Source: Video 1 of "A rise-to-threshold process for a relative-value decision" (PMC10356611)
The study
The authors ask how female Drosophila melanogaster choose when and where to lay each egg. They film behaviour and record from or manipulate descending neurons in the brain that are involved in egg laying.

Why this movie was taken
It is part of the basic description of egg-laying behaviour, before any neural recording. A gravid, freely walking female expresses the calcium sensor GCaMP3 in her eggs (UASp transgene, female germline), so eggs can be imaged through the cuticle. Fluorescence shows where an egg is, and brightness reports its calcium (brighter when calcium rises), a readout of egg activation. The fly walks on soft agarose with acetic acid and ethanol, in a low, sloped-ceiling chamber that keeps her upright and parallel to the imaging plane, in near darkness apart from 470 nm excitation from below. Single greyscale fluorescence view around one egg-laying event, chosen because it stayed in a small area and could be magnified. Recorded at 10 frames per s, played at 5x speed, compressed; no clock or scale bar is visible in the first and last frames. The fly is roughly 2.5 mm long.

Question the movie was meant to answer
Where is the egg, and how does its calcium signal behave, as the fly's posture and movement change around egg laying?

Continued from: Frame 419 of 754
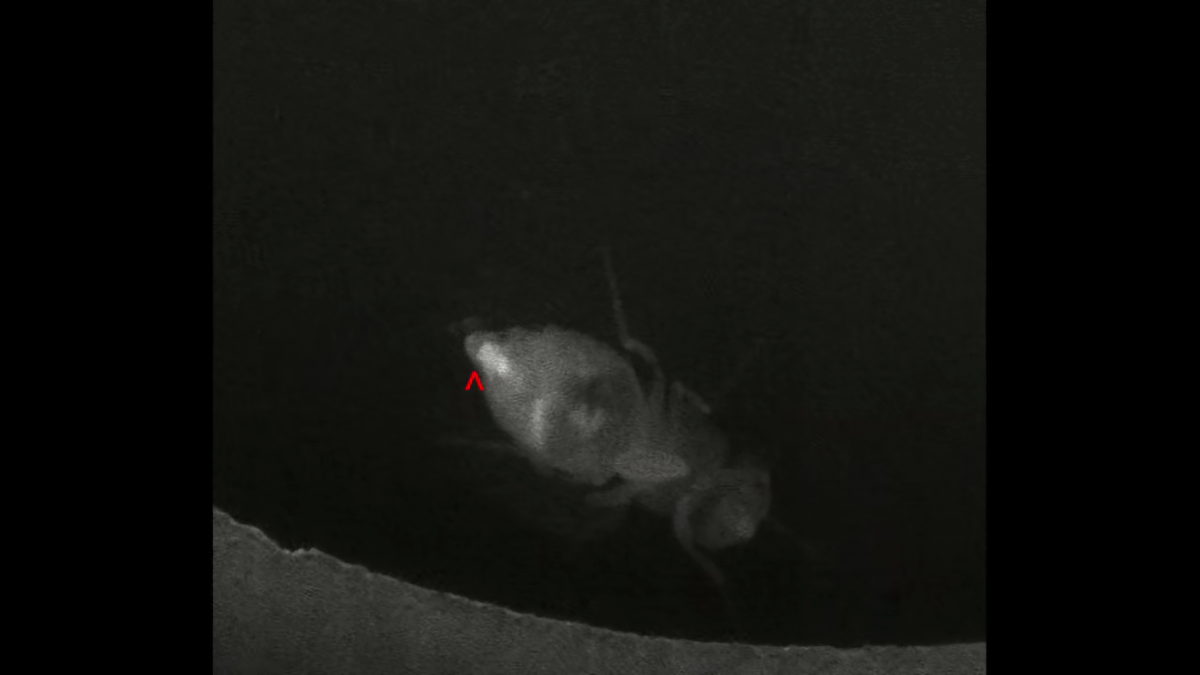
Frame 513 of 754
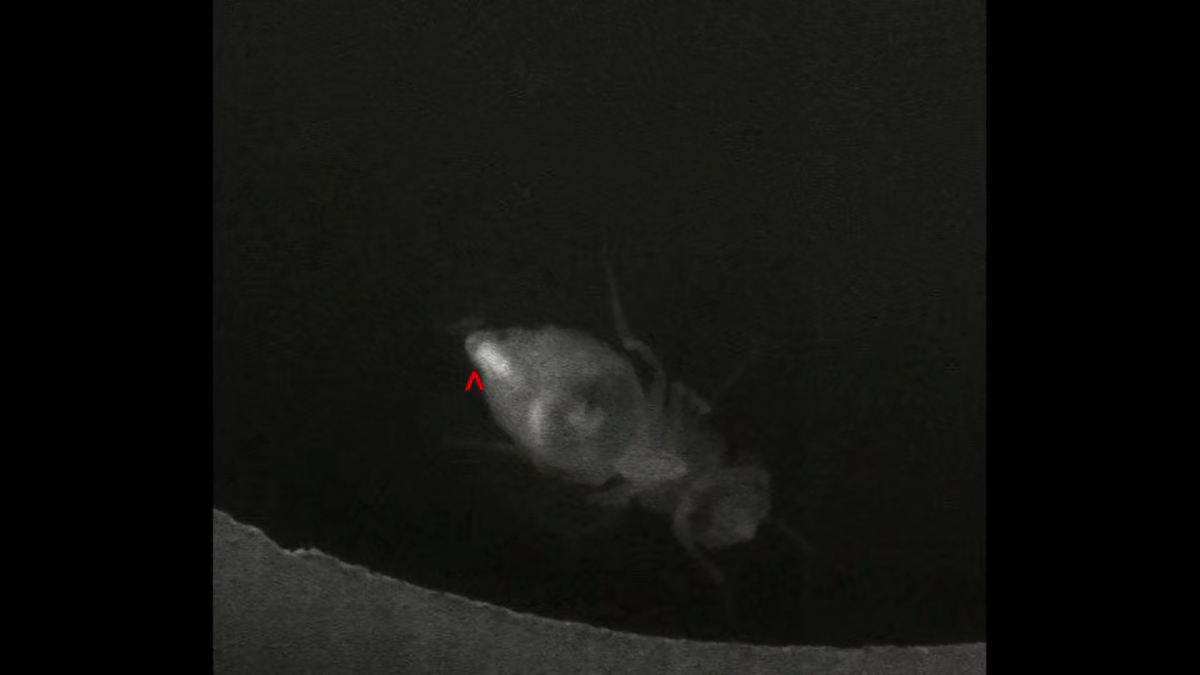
The female simply holds the egg in her uterus, with her legs planted and her abdomen and capped tip in the same pose. The pause suggests that the posture she eased into is stable, and that an activated egg need not be expelled at once. Whether she is waiting for a laying decision or for her reproductive tract to finish preparing cannot be told here.

GCaMP3 in the egg stays high and nearly level, with only small fluctuations. The oblong behind the cap is almost evenly bright, then steps down to the dim extension at its inner end, and that step does not advance. *Drosophila* eggs are known to leave posterior end first, and calcium waves often start at that pole and take minutes to spread, so this could be a very slow or stalled wave that has not reached the anterior. Thicker tissue over the inner part would produce the same step more simply. The laid egg stays dim and even.

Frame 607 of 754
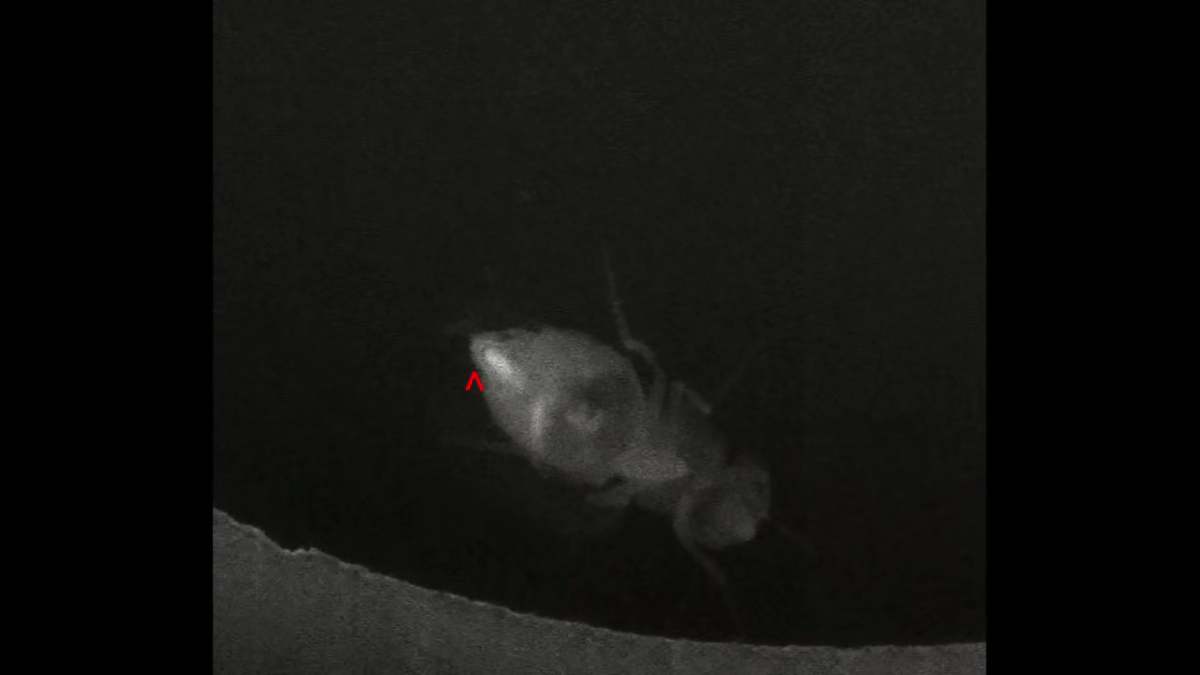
The female keeps the egg in her uterus but now works the tip of her abdomen rhythmically around it, ending the long still pose. With her legs planted, she squeezes the tip into a narrow extension and releases it again and again, at least nine times in about 6 s, often about half a second apart. Most squeezes fall in one growing bout, two follow after a short gap, and then the tip settles into a short, blunt point for the last few seconds. With each squeeze the egg's bright end jumps outward, by up to nearly half an egg length, and slips back. She is probably alternating contraction and relaxation of the rear body-wall muscles, perhaps with the uterine muscles, which could seat the egg or test its position. Failed expulsion is possible, as incomplete expulsions are known in other females (PMC10244180), but nothing emerges and she shows no clear downward bend.

GCaMP3 in the egg brightens with every extension and dims with every retraction. That locking to movement favours changing depth or overlying tissue over rapid calcium pulses, since activation waves are known to take minutes. The egg still outshines the abdominal streak, so its calcium probably remains raised, with no visible wavefront.

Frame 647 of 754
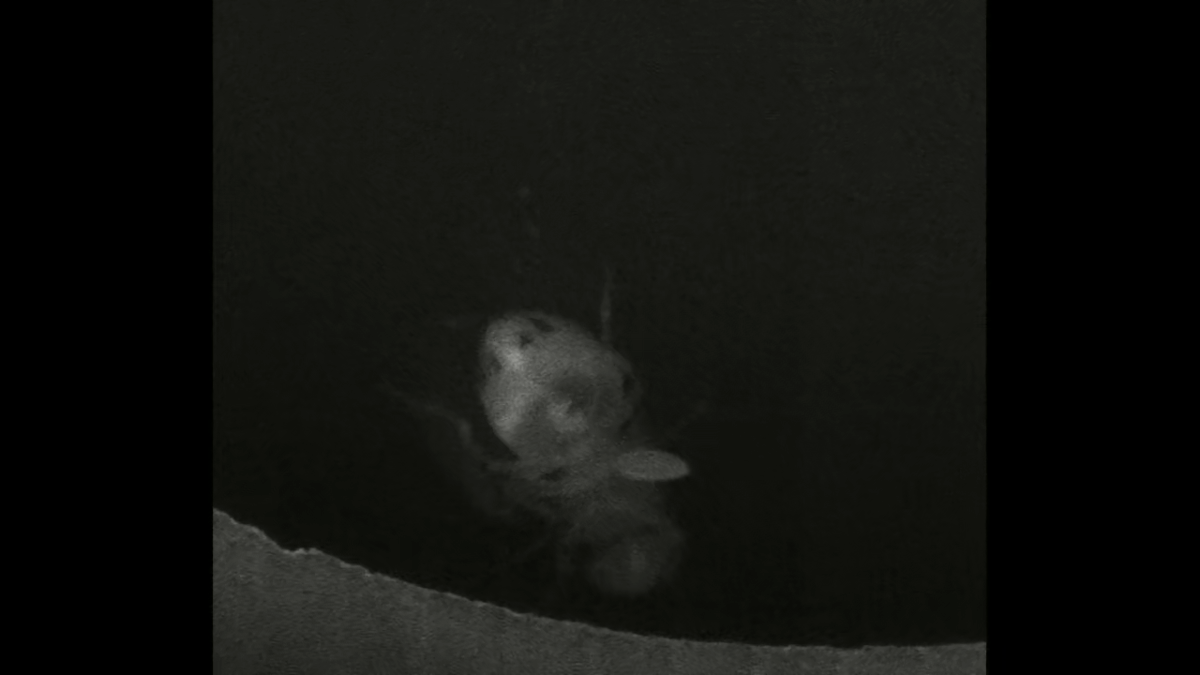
The female squeezes the egg toward the outlet in a second rhythmic bout, then draws it back inside and starts moving again, the first clear walking movement since she settled to work her abdomen. With her legs planted, she narrows and extends her rear abdomen in about four quick, growing squeezes, relaxing partly between them, until at the last and strongest the egg fills the neck behind the flared genital plates. She then rapidly draws the tip into a broad, rounded end and pivots her head and thorax about 30 to 40 degrees away from the laid egg, repositioning her legs.

No new egg is left on the agarose, and a dimmer bright patch remains behind the tip, so she probably still carries it. The squeezes may have seated the egg before a search for a site. The foreshortened abdomen and dark gaps near its tip could reflect downward bending or body tilt, so laying may be near but is not shown.

GCaMP3 rises with each squeeze, then drops abruptly with the retraction. Overlying tissue or depth explains that better than so fast a calcium fall, though calcium could also be declining.

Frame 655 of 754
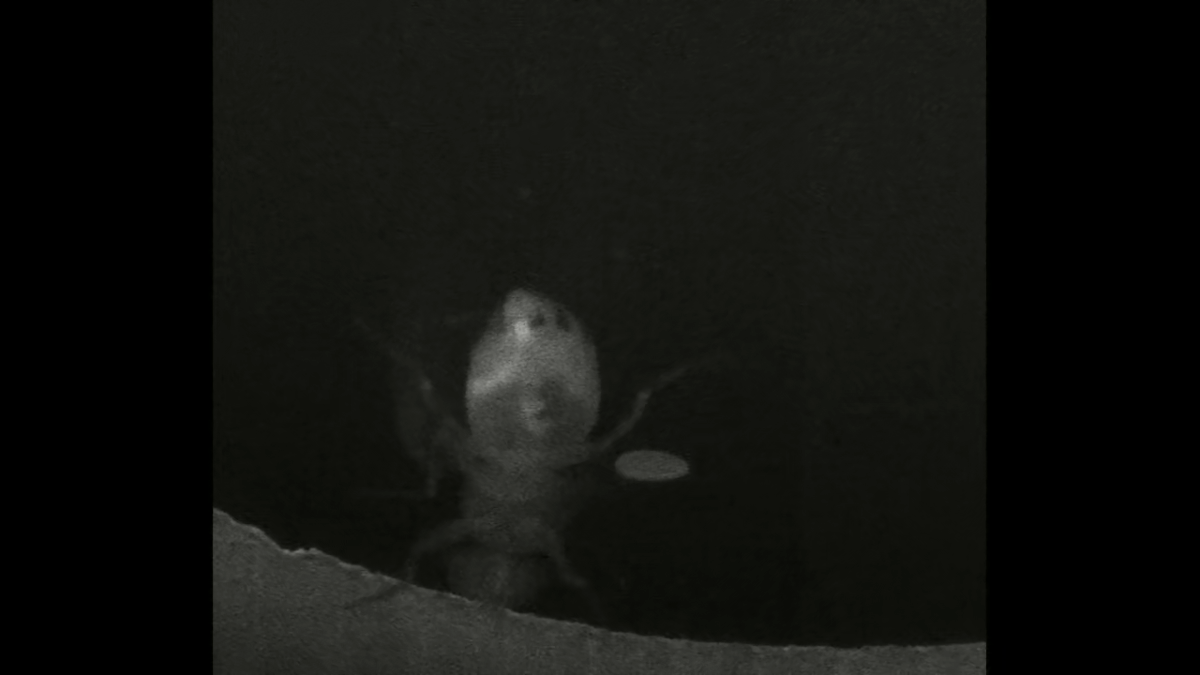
The female resumes walking while probably still carrying the egg, which fits a search for a site after ovulation better than immediate laying. She continues turning away from the laid egg, swinging her head and thorax by roughly another 30 to 40 degrees until her head reaches the bordering surface, with her forelegs spread around it. The hind leg on the laid egg's side stays trailing through most of the turn, then swings forward, as expected of stepping around a temporary support.

Her abdomen quickly lengthens back into a tapered oval as she straightens. The foreshortening at frame 647 was therefore a passing bend or tilt, not the start of laying. The dark gaps persist beside the tip, so they are probably a local feature of the tissue or cuticle around the egg.

GCaMP3 condenses into a small bright spot just inside the tip, probably the egg's outlet end seen under thinner tissue; the egg's full outline is hidden, so this is not clear evidence of a new calcium rise. No new egg appears on the agarose.

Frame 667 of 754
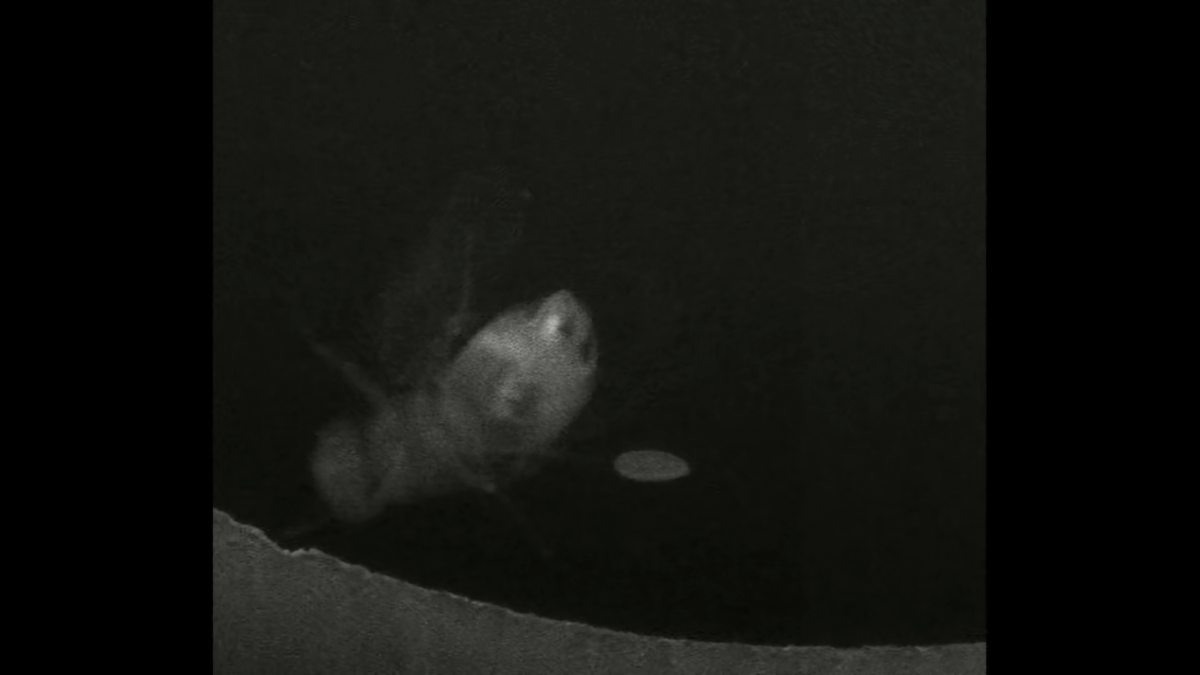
The female turns away from the bordering surface instead of exploring along it head-on, still probably carrying the egg, so this remains search-like walking rather than laying. Her head first lifts off the border with little rotation; then she pivots quickly, swinging her head and thorax another 45 degrees or so away from the laid egg, while her abdominal tip shifts by only about half an egg length. Forelegs and middle legs reposition while the egg-side hind leg stays extended until late, which fits stepping around a rear support. Contact with the border probably triggered the turn, though she was already rotating that way.

Her abdomen stays long and tapered, without downward bending, and no new egg appears on the agarose. Before the pivot, the GCaMP3 spot flares and lengthens toward the outlet just as the tip narrows, then returns within a fraction of a second to a compact spot beside the same dark gaps. That matches the earlier squeezes, so she probably gave the egg one more brief push while walking; a calcium pulse would not be expected to end so fast. The flank streak blurs only later, as her body rotates. The egg's calcium may still be raised.

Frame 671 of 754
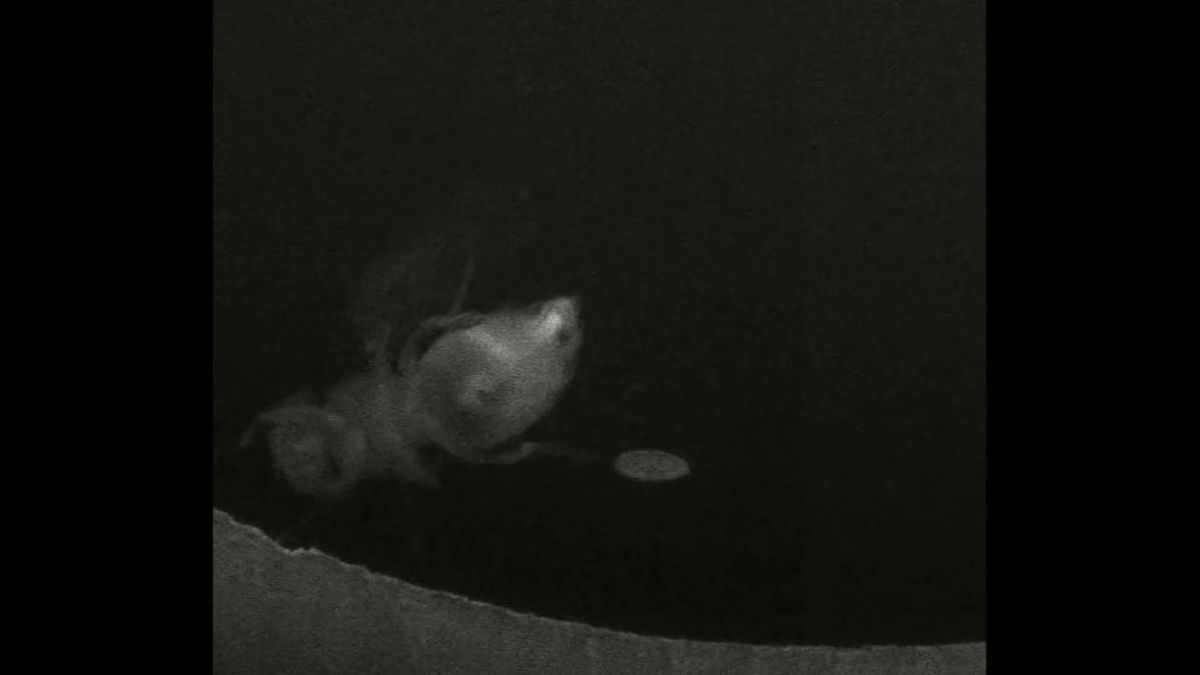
The female steps forward and straightens out of her turn, still probably carrying the egg. Her head and thorax advance by roughly half an egg length and swing about another 10 degrees away from the bordering surface. Both hind legs stay splayed with their feet nearly planted, while the egg-side middle leg is drawn forward, so the hind legs may be pushing the body ahead.

Her abdominal tip barely follows: it quickly narrows to a point, then holds that shape as the body moves on, making her look about 10% longer. She is probably extending or lowering the ovipositor, perhaps to probe the agarose, though roll out of the turn could also contribute. Nothing emerges, and a brief narrowing like the earlier ones does not by itself mean laying.

GCaMP3 spreads from a compact spot into a short streak reaching closer to the outlet. The egg's end may be pressed into the narrowed tip, but the flank streak sharpens too, so changed orientation explains this better than a calcium rise.

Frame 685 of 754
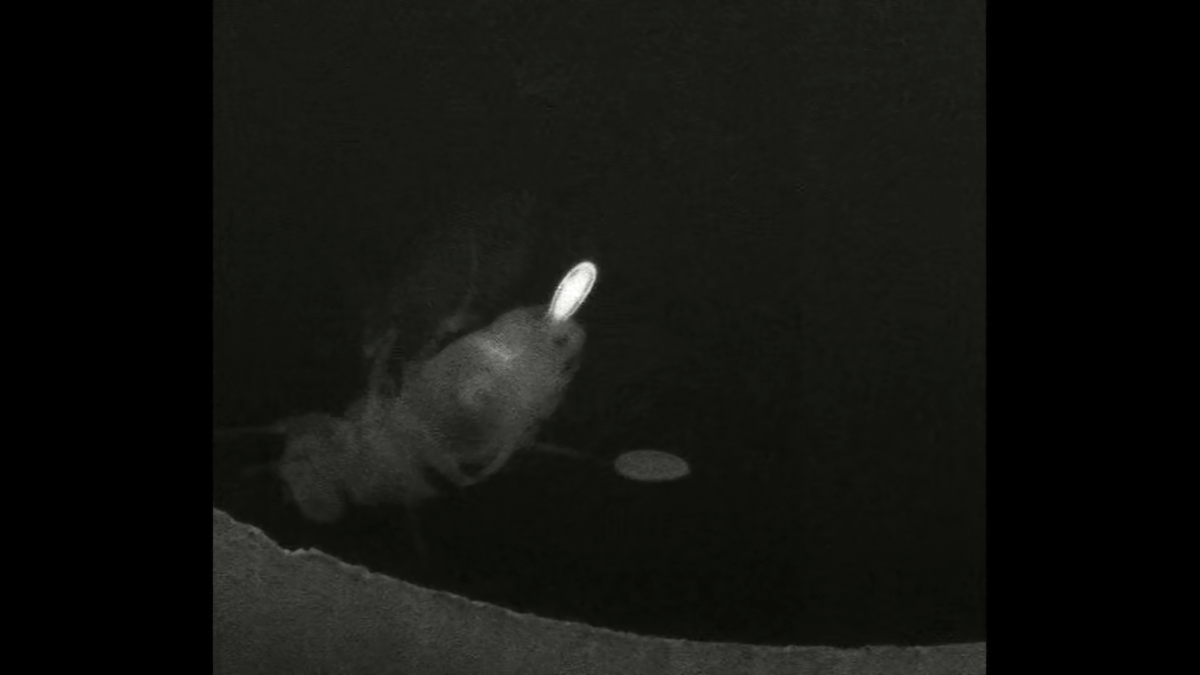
The female lays the egg, pushing it out of the uterus through the ovipositor with her hind legs still braced. The narrowing I hesitated over at frame 671 was therefore the start of expulsion. The egg first fills and stretches the tip, then quickly slides almost entirely out and stalls with its inner end still against her. The genital plates probably spread around it while uterine and abdominal muscles squeeze. As it leaves, her rear abdomen shortens and rounds, as expected from losing that volume and relaxing the tip.

GCaMP3 in the emerging egg far outshines the older laid egg. With both now uncovered, this is the clearest evidence that its calcium is still high at laying, and that the older egg has probably returned to low calcium. The sudden brightening during exit is mostly unmasking. The signal fills nearly the whole egg, so overlying tissue explains the earlier gradient better than a wave confined to one end. The thin outer rim is probably eggshell.

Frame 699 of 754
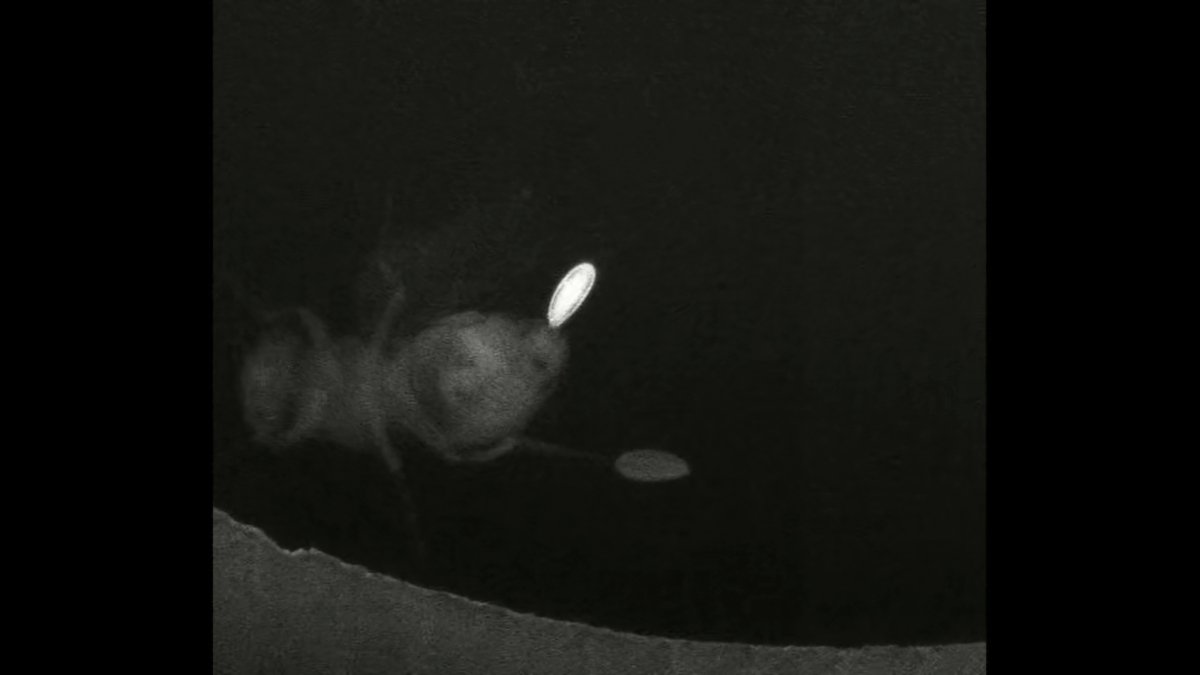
The female finishes expelling the egg and starts to leave it, anchored to the substrate. She first pauses with the egg's inner end still against her, then swings her head and thorax roughly 25 degrees away from the bordering surface, spreading her middle legs while the egg-side hind leg stays braced. The egg neither shifts nor rotates with her, so the agarose is probably already holding it, letting her pull free by moving her body rather than by pushing further.

As her tip slides aside, it uncovers the egg's narrower inner end, which fits a posterior-first exit with the anterior end leaving last. That end still lies close to the genital plates, so full separation is not certain. Her abdomen shortens and rounds again, through relaxation or body pitch.

GCaMP3 stays bright along the new egg with no visible decline, so its calcium apparently outlasts expulsion, although near-saturation could hide small changes. The older egg stays dim.

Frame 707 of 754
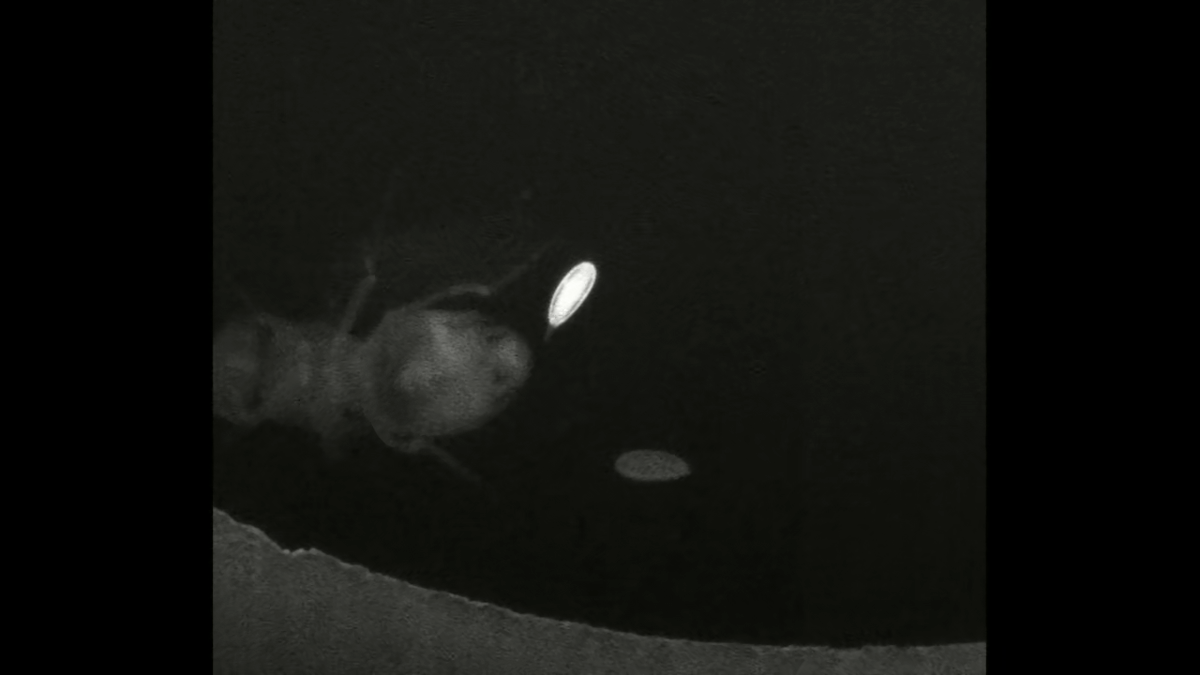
The female separates from the egg and walks away from it, which settles the doubt at frame 699: laying is complete. She steps forward early in the interval, drawing her abdominal tip clear by about half an egg length, then pauses. The outer hind leg trails back past the new egg, while the older-egg-side hind leg finally lifts and swings forward, as in ordinary stepping. The egg does not move, so the agarose is probably gripping it.

Her withdrawal uncovers a thin, dim extension at the egg's inner end, probably the dorsal appendages, eggshell filaments that help the embryo breathe. They mark the anterior, strengthening the case for posterior-first exit. Follicle cells make them, so they should lack germline GCaMP3.

GCaMP3 in the egg stays high without a visible decline. The patch inside her rounded tip is far dimmer than the egg, so it is probably tissue or autofluorescence rather than a second activated egg.

